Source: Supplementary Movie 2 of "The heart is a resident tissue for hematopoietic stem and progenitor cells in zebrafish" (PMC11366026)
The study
The authors image living zebrafish embryos and larvae to ask how the endocardium, the endothelial lining of the heart chambers, relates to blood-forming cells. They use transgenic reporters, photoconversion tracing, heart culture and gene knockdown.

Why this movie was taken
It shows the heart while beating, whereas most confocal images in the study were of stopped hearts. The fish carries Tg(kdrl:GFP), which labels endothelial cells including the endocardium, and Tg(gata1:DsRed), which labels erythroid (red blood cell lineage) cells. GFP is green; DsRed appears to be the magenta channel (colours inferred from the frames). It is a single view of one z-slice. Methods give spinning disk imaging at 100 frames per second with a 40x water lens for beating hearts; playback speed, exact age and scale are not given, and no clock or scale bar is seen. No treatment is mentioned. The supplement places the ventricle on the right of the video, but we are unsure this fits the orientation of this file.

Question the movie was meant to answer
Where are the gata1:DsRed cells in the beating heart, what shapes are they, and how do they move relative to the kdrl:GFP-labelled lining?

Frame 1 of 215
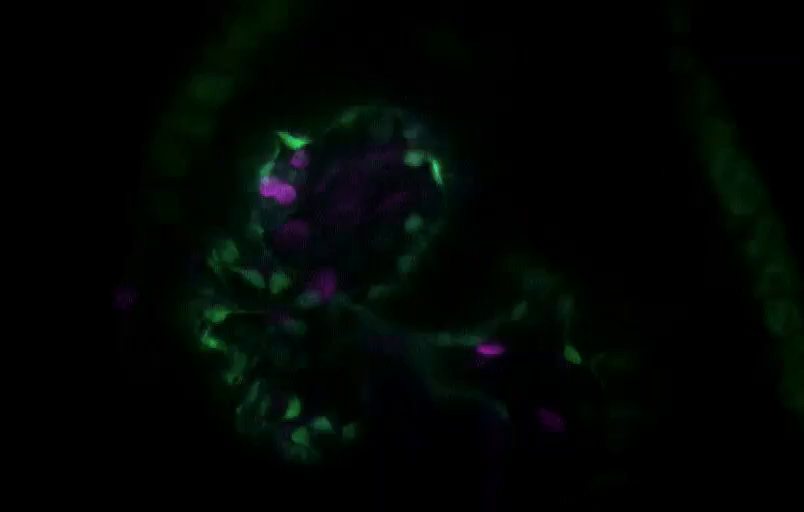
The zebrafish heart is a two-chambered pump: blood enters a thin-walled atrium, passes the atrioventricular canal into a muscular ventricle, and leaves through the outflow tract. Endocardium, marked by kdrl:GFP, lines both chambers, while gata1:DsRed marks erythroid cells. The unlabelled myocardium does the squeezing. The movie asks whether every erythroid cell travels with the blood or whether some stay with the lining through each beat, as might be expected if endocardium were a source of blood cells.

Here one rounded lumen is open, its endocardium stretched into a thin rim with widely spaced cell bodies, which suggests it is at or near filling. It runs on into a region of crowded, angular endocardial cells, as expected over trabeculae, so the two together are probably the ventricle. The slender-walled space beyond the narrow junction would then be the atrium, but the stated orientation is uncertain and one frame shows no flow direction.

Inside the open lumen, faint DsRed streaks are probably erythrocytes moving during the exposure. By contrast, a bright pair of rounded cells and a smaller one lie sharply resolved against the endocardium, so they are moving slowly or are held there. In the probable atrium, DsRed cells look elongated, consistent with disc-like erythrocytes seen edge-on. One frame cannot distinguish attachment from passing contact.

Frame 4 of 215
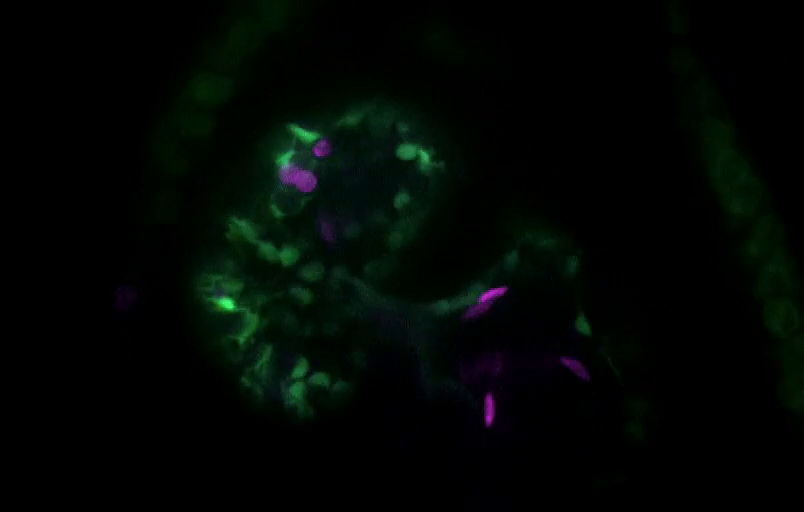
The larger GFP-lined chamber is now contracting and emptying. Its endocardium draws inward, the cells along its rim look rounder and closer together, and the blurred DsRed cells in its lumen thin out to one faint cell near the base. The crowded endocardial cells beside it shift inward in the same stroke, which supports reading this region and the rounded lumen as one trabeculated ventricle.

The thin-walled space beyond the narrow junction appears to widen as more slender DsRed cells enter the plane, which fits an atrium filling during ventricular systole, though an outflow segment is not excluded.

The rounded DsRed pair and the smaller cell travel inward with the adjacent endocardium and keep their spacing while luminal cells change position. That strengthens the case for retention, by adhesion or by shelter in a trabecular pocket; one partial stroke cannot distinguish these.

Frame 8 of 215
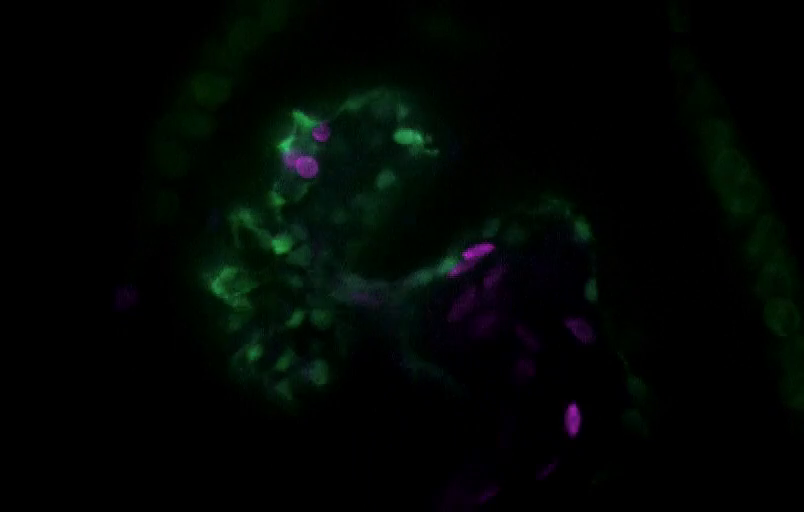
The atrium is now filling while the ventricle stays contracted. Slender DsRed cells enter at the end of the thin-walled chamber farthest from the ventricle and advance toward its roof and the narrow junction, as the GFP-lined roof lifts and the far wall moves outward. Flow toward the ventricle is what venous inflow should look like, and it weakens the outflow-tract alternative. Faint DsRed signal gathers at the junction, perhaps erythrocytes waiting at a closed atrioventricular valve, though the leaflets are not resolved.

The ventricle tightens only modestly: trabecular endocardial cells move inward and the whole chamber shifts away from the atrium. The last dim cell in its lumen fades, by ejection or by leaving the plane.

The rounded DsRed cells keep following the neighbouring endocardium, but flow here is now slight, so ventricular refilling will test retention better. In the atrium, two slender cells also travel with the wall while others stream past, so moving with the lining does not by itself prove adhesion.

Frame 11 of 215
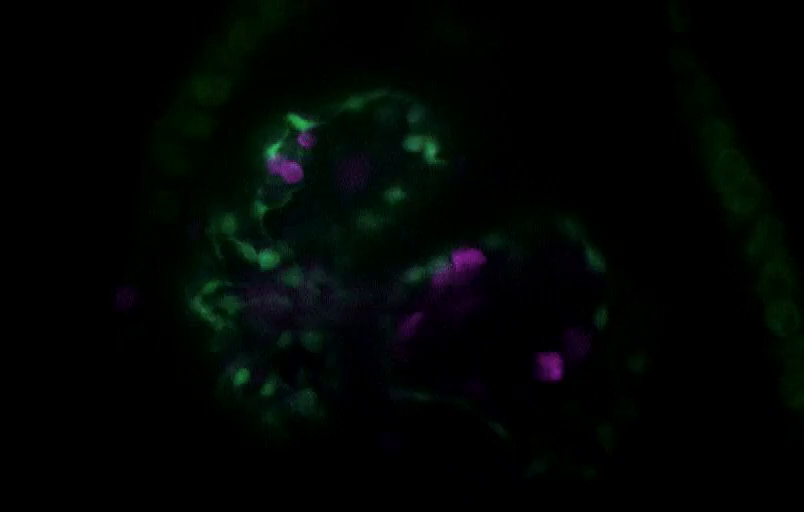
The ventricle has finished contracting and is relaxing while the atrium completes its filling; blood then crosses as the atrium starts to contract. At first both chambers change slowly: the ventricular endocardium eases outward, so the lumen regains about a tenth of its contracted width without visible inflow, and the atrium keeps filling. Then, in the last step, a diffuse DsRed haze spreads from the junction deep among the trabecular endocardial cells, and a dim cell appears in the ventricular lumen. This is probably erythrocytes crossing an opened atrioventricular valve too fast to resolve. In the same step the atrial roof drops, its floor comes into view, and a bright slender erythroid cell jumps inward toward the junction, so visible inflow coincides with the start of atrial contraction. That cell's blocky shape is probably motion smear or a flip, not a new cell type.

The faint junctional signal I read as cells waiting at a closed valve had already faded before this inflow, so that reading is weaker.

The rounded DsRed cells stay sharp, nearly keep their spacing, and move outward with the ventricular lining. Retention is thus supported through early relaxation, though a sheltered pocket would also protect them from the inflow.

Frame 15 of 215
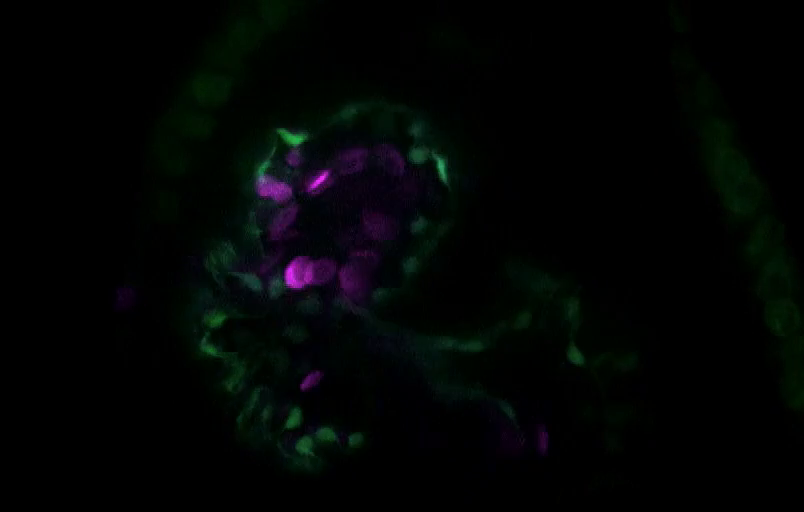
Atrial systole has emptied the atrium and filled the ventricle. In one step the atrial roof drops toward its floor, its DsRed cells nearly all vanish, and erythroid cells appear throughout the ventricular lumen as the endocardium spreads outward, including around the trabecular recesses. That transfer is too fast to follow cell by cell. The ventricle then stays nearly full while its cells drift slowly, and the atrium narrows further until two slender cells appear near its inflow end, perhaps early refilling or backflow.

The slowed cells appear as broad ovals or bright thin lines, consistent with flattened erythrocytes seen face-on or edge-on.

The rounded pair and smaller cell keep their arrangement and move with the neighbouring endocardium, so they were not swept away by filling. This strengthens retention, but newly arrived cells also linger beside the lining and in a trabecular recess. The coming ejection is the more telling test; adhesion and shelter remain unresolved.

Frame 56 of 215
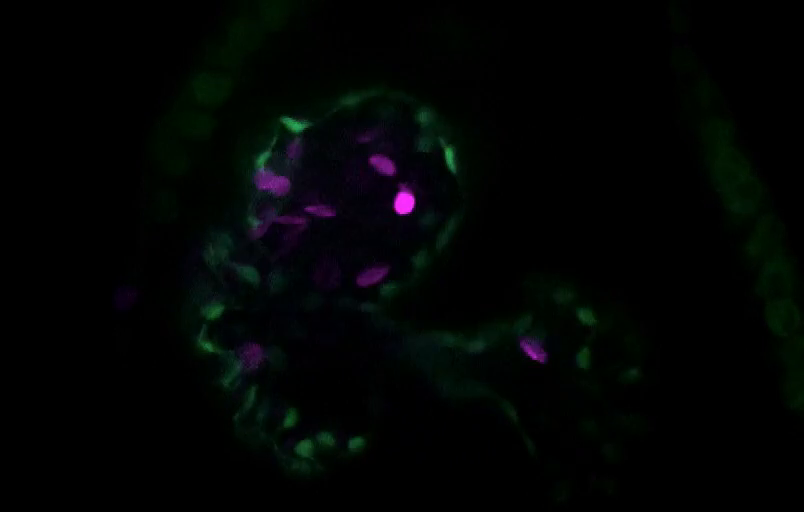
The ejection test now favours retention: over about three beats the ventricle has exchanged its circulating erythroid cells, while the rounded pair and smaller cell remain beside the same endocardial cells. In the latest beat, ventricular contraction nearly clears the lumen and the next filling brings new DsRed cells, yet the trio only tilts and shifts with the lining. Adhesion or enclosure in an endocardial pocket is now likelier than passing contact, but neither this nor an endocardial origin is shown.

The retained site is not empty of traffic. As the previous filling ends, a faint DsRed cell appears on the wall side of the pair, in or over a small GFP-bordered recess below it; it overlaps the pair as contraction starts and is gone a few frames later, leaving the pair in place. Either the recess communicates with the circulation or that cell passed at another depth. Cells that had lingered at the ventricular base and in the trabecular recess are also replaced, so those were brief stops. A very bright, compact round cell arrived with the inflow, so roundness alone does not mark a retained cell.

While the ventricle was contracted, two slender erythroid cells stacked at the atrial side of the junction, then left as elongated cells appeared in the ventricle. This revives my closed-valve reading, though the leaflets remain unresolved.

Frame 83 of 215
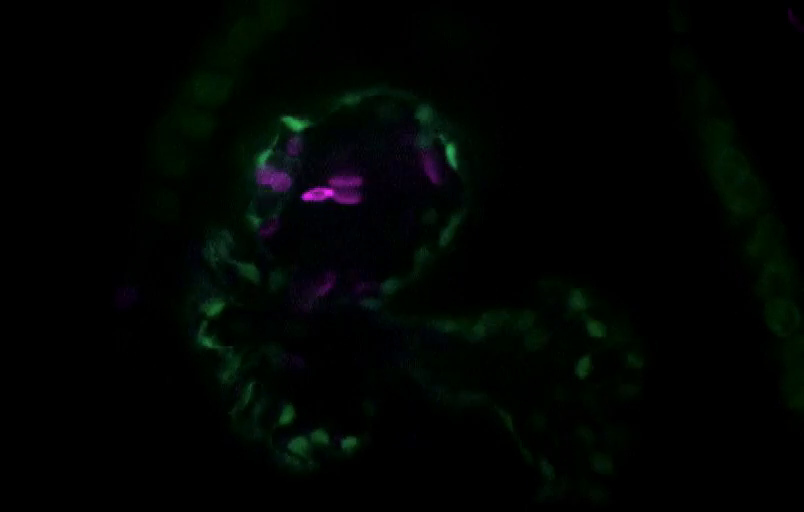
The ventricle keeps renewing its circulating blood, while the rounded erythroid pair and smaller cell stay with the same patch of endocardium through about two more beats. At matching filled phases they return almost to their earlier positions. Contraction swings the pair until one cell partly overlaps the other, and filling reverses this, as expected for cells carried by a deforming wall.

The endocardium now gives a better clue to how: when the ventricle contracts, thin kdrl:GFP processes link the rim cells beside the pair and outline a small recess. This favours shelter in a trabecular or endocardial pocket, though one slice cannot show whether it is closed, and adhesion may contribute.

By contrast, the very bright round cell and the cell in the distant trabecular recess are gone. New luminal cells are mostly slender, and a bright one has a darker centre, probably its DsRed-poor nucleus. Slender cells beside the junction disperse before ventricular filling, weakening the idea that they wait at a closed valve.

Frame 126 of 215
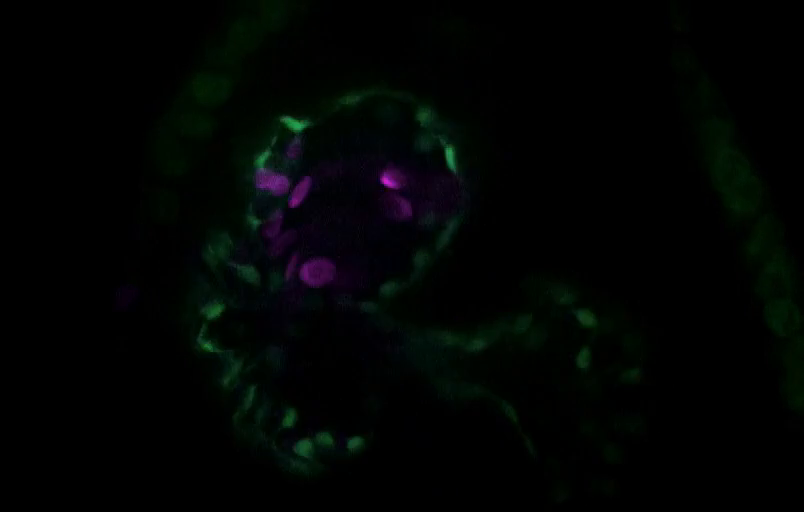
The ventricle has again replaced its circulating erythroid cells over about three more beats, yet the rounded pair and smaller cell keep their place beside the same endocardial cells. In the latest beat, contraction clears every other DsRed cell from the visible lumen. A large rounded cell lying on the rim just below the pair leaves early in the stroke. The last to go is another rounded cell: it starts at the ventricular base, where it briefly overlaps a GFP-positive endocardial cell, then moves past the site below the pair into the lumen and fades. After refilling, other cells occupy that site. Neighbouring positions on the wall therefore hold blood only briefly, which points to something local that retains the trio.

One newly arrived slender cell appears below the pair and is next seen along its luminal side, probably sliding past. Faint kdrl:GFP strands still border a small recess around the pair during contraction, so an endocardial barrier is plausible, though adhesion remains possible.

Slender atrial cells vanish as DsRed haze crosses the junction. The atrium is still wide, but its wall cells have just reversed their filling movement, so this inflow fits the onset of atrial contraction. The ventricle had already begun to widen over the preceding frames, without visible inflow. In the ventricle, the same population appears as thin lines or as a broad oval with a faint central structure, probably the nucleus seen face-on.

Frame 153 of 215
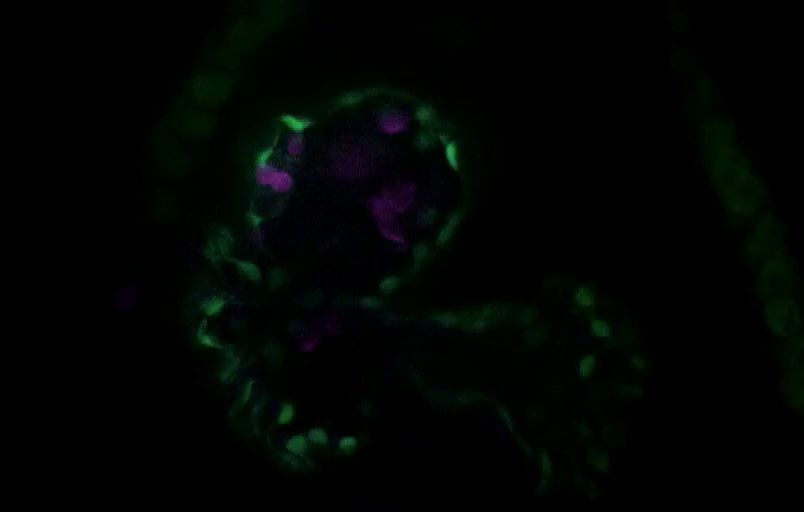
Over about two more beats the ventricle again replaces its circulating erythroid cells, while the rounded pair and smaller cell keep their places on the lining. The pair overlaps during contraction and separates on refilling, as before. Just below it, thin kdrl:GFP processes now outline a rounded compartment that stays largely free of DsRed while inflow haze passes on its luminal side. This strengthens the case for an endocardial partition, though one slice cannot show whether the pair lies within a closed pocket.

A round cell at the ventricular base briefly shows GFP and DsRed together as contraction starts. It then moves into the lumen, leaving the endocardial cell behind, before fading. The overlap was therefore probably two cells stacked in depth, not a transitional endothelial-erythroid cell, and its round shape did not keep it there.

DsRed haze enters the ventricle while slender cells remain in a still-wide atrium. The atrial wall cells have already begun to reverse in that same frame, so this is the first blood moved by atrial contraction rather than clear evidence of filling before it.

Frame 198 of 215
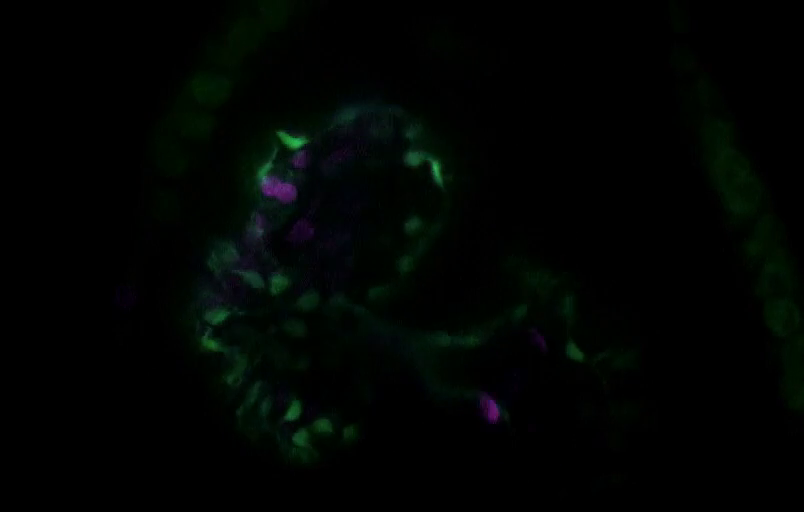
The ventricle exchanges its circulating erythroid cells again over about three more beats, while the rounded pair and smaller cell stay with the same endocardial cells. Retention now spans most of the recording. The closest comparison comes from a very bright slender cell that arrives with filling and lies right beside the smaller retained cell. It is gone once contraction begins, whereas its neighbour remains, so the difference is probably local adhesion or enclosure rather than slow flow along that wall.

During contraction the smaller cell rounds up in the plane with a darker centre, probably its DsRed-poor nucleus, and swings with the lining. The pair again overlaps and then separates.

As inflow starts, DsRed haze curves around the luminal side of the kdrl:GFP-bordered compartment below the pair, which is largely dark again once the ventricle is full. This supports a partition that deflects blood, but neither closure around the trio nor emergence from endocardium is visible.

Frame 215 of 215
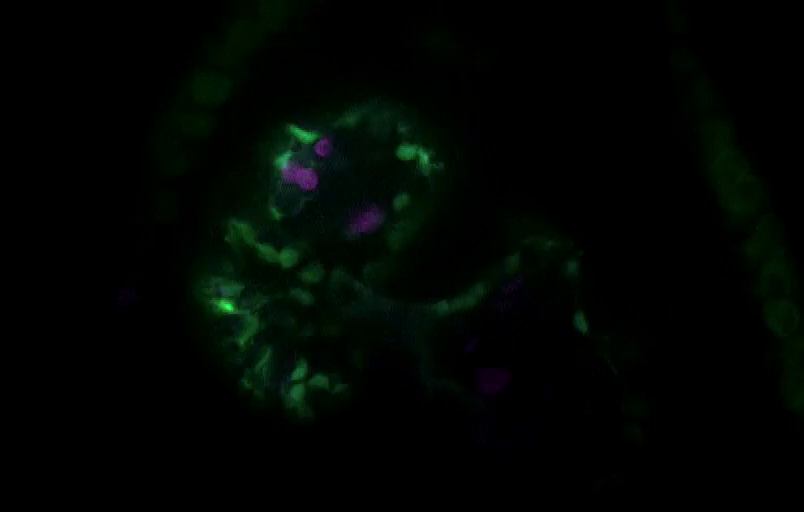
The heart completes one more full beat and starts another ejection, and the retained trio ends as it began: the rounded erythroid pair and smaller cell ride inward and outward with the same kdrl:GFP-labelled cells. As the first contraction starts, a DsRed cell from the wall side of the rim appears in or over the GFP-bordered compartment below the pair, then is seen only as a blur on its luminal side. The compartment is therefore not a strict barrier, unless that cell crossed at another depth. Inflow next sends a blurred DsRed cell past the pair's luminal side while the atrium is still wide. Atrial emptying then fills the ventricle with oval and slender erythroid cells, and the compartment stays largely dark for the rest of this beat.

In the final contraction, a bright cell leaves a trabecular recess, shows DsRed and GFP together as it passes a basal endocardial cell, and emerges into the lumen as the only other clear DsRed cell there. Following it through shows stacking, not a double-positive cell.

Most gata1:DsRed cells are therefore flattened and circulating, whereas a few rounder ones persist against ventricular endocardium. Adhesion, enclosure or both could hold them. No cell buds from the lining here, and one slice over some 15 beats cannot establish endocardial origin, which needs lineage tracing.

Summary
The zebrafish atrium collects venous blood and passes it through the atrioventricular junction to a trabeculated ventricle, which ejects it. The kdrl:GFP-labelled endocardium moves with the walls, since the unlabelled myocardium supplies the force. The heart completes about 15 regular beats, one every 14 frames. At 100 frames per second that would be about 7 beats per second, improbably fast against roughly 4 per second reported for larvae (PMC8771564), so this file probably does not keep every acquired frame, and I give times as frame numbers.

In the first beat the ventricle contracts (frames 1–7) while the atrium fills. The ventricle begins to widen over frames 8–10; diffuse DsRed crosses the junction at frame 11, as the atrial roof starts to drop, and atrial emptying completes ventricular filling by about frame 13. The cycle repeats to frame 215. Each beat replaces most visible erythroid cells in the ventricle, yet a rounded pair and a smaller cell stay beside the same ventricular endocardial cells, moving inward and outward with them. At matching phases the pair returns to within about a tenth of a cell width. It overlaps during contraction and separates on filling.

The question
The movie answers it partly. It shows location, shape and motion well: most gata1:DsRed cells are in the chamber lumens, look oval or slender depending on orientation, and leave within a beat or so (frames 15, 56, 126, 198). Three rounder cells remain against the ventricular lining and follow it (frames 1, 11, 56, 153, 215). Shape alone does not predict retention, since a bright round cell at frame 56 leaves. One slice cannot show whether the trio is adherent, enclosed by endocardium or beneath it. No cell is seen emerging from endocardium, and DsRed cells that briefly overlap a GFP-positive basal cell move on without it (frames 113, 141–143, 212–213). The movie is compatible with an endocardial origin but does not test it.

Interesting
1. A kdrl:GFP-bordered compartment below the retained pair is usually dark (frames 153, 215), and inflow curves past it at frame 193. Yet at least twice a DsRed cell from its wall side appears in or over it and is gone a few frames later (frames 40–45, 197–201). It is more likely a trabecular recess open to blood than a sealed pocket, unless those cells passed at another depth, and this makes local adhesion of the pair more plausible. Confidence is moderate. Gated volumetric imaging with membrane and myocardial reporters, plus a plasma tracer, would test closure.

2. The ventricle widens for three or four frames before atrial contraction, regaining about a fifth of its stroke, but visible DsRed inflow appears only when the atrial wall cells reverse (frames 11, 53, 123, 151). Relaxation therefore leads, and atrial contraction seems to deliver most erythroid cells. Confidence is moderate: early inflow could be out of plane or cell-poor, and the valve is unresolved. Faster imaging of valve leaflets and both chamber volumes would test this.

3. The trio neither visibly divides nor flattens while circulating cells pass. They could be less mature erythroid cells, or erythrocytes seen from one angle and protected from shear. Confidence is low. Photoconverting them, following them for hours and checking maturation markers would help, as would transiently stopping the heart to compare shapes.

